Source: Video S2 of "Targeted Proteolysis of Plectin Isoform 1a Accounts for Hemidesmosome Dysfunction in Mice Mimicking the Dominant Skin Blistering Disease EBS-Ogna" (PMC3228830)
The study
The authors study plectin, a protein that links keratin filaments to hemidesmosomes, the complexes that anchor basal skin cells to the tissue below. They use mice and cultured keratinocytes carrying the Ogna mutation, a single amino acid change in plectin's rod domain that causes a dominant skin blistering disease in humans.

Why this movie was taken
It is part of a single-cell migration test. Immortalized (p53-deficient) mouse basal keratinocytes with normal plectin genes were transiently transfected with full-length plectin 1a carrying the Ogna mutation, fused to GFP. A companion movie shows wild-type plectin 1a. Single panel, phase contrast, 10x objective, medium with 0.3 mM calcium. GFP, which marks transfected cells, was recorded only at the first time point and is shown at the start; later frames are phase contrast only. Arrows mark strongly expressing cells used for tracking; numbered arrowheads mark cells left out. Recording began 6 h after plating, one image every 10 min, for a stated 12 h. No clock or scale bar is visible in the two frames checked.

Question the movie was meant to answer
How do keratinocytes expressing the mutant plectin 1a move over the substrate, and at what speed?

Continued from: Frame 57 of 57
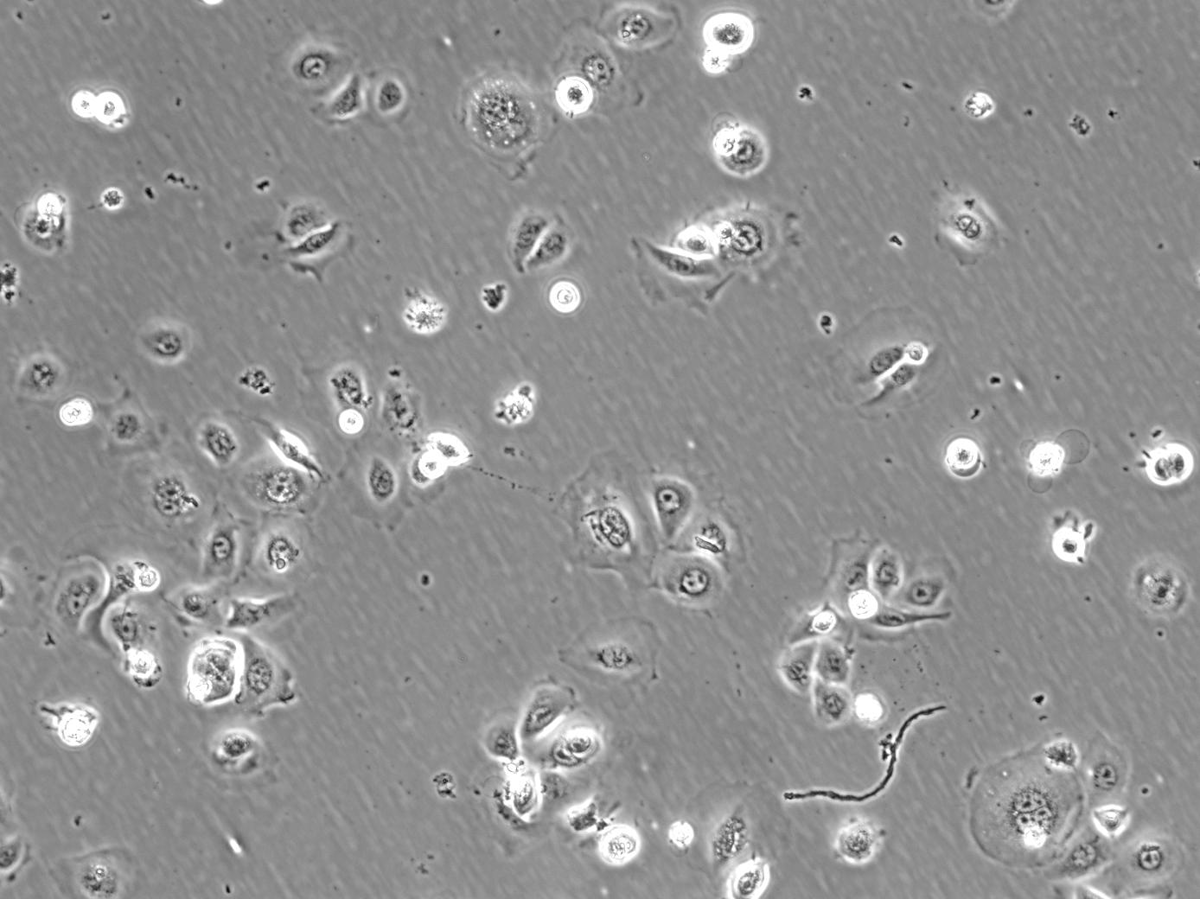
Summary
Keratinocytes crawl by extending actin-driven lamellae, gripping through integrins and contracting their rear. Plectin 1a ties keratin to the hemidesmosomal integrin α6β4, so altering it could change how firmly cells hold on. The first 12 frames repeat one GFP image. Phase contrast begins at frame 13, counted here as 0 h, and the remaining 45 frames cover 7.3 h at 10 min each, short of the stated 12 h.

Throughout, cells changed shape and polarity within 10 to 20 minutes but usually travelled little. At 0 to 1.7 h (frames 13 to 23), lamellae collapsed, tails formed and fronts swapped ends. The first clear division came at about 2.3 h (frame 27), and more followed from 4 h (frame 37). Most daughters respread quickly, near where their mother had rounded. Cells that met stayed together, turned or pulled away, suggesting contact inhibition and weak adhesion. From about 6.2 h (frame 50), one long-rounded cell blebbed and probably died. By 7.3 h (frame 57), many cells remained near their starting sites.

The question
The movie answers this partly. The GFP image picks out two strong expressers chosen for tracking. The one above the central trio crawled to its neighbours, left and returned, ending 1.7 of its own diameters from its start; summed over 30-minute steps its path was nearly 6 diameters, about 0.8 per hour. The very large one in the left-hand group ended 1.4 diameters away, with a path of about 2, perhaps partly moved by its neighbours.

In the wild-type plectin 1a companion movie, three marked cells ended only 0.3 to 0.5 diameters from their starts, with paths below 1. The mutant-expressing cells were thus the more mobile, in line with reports that keratinocytes from Ogna mice migrate faster (PMC8468861). Five cells cannot establish an effect: one unmarked cell in the mutant movie also kept shifting back and forth, and crowding differs between cells. Without a scale bar no speed in micrometres follows. Many more marked, isolated cells are needed.

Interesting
1. Sister cells spin persistently before separating. The upper-left pair turned in one sense at every step from frame 28 to 55, a little over two full turns in 4.5 h, while a pair near the upper central trio turned more slowly the other way. Mutual protrusion along the shared contact could drive this; opposite senses argue against medium flow. Vary calcium, block E-cadherin or inhibit Rac, and measure rotation.

2. Long-rounded cells meet different fates. The rightmost far-right cell, GFP-positive at the start, stays round from frame 13 and divides at about 5.5 h (frames 46 to 47). Its GFP-negative neighbour, flat at first and round since about frame 22, blebs after some 4.7 h and probably dies. Mitotic delay is plausible; loss of p53 or poor attachment might contribute. Film histone and caspase reporters, with and without p53.

3. One cell may enter another. In the lower cluster a bright round cell slides onto a flat one at frames 32 to 33, and from frame 34 to the end it sits beside a nucleus bent into a crescent, the outline described for entosis, which mitosis or matrix detachment can trigger (PMC10907354). Simple overlap remains possible. Confocal stacks with two membrane labels and ROCK inhibition would test it.

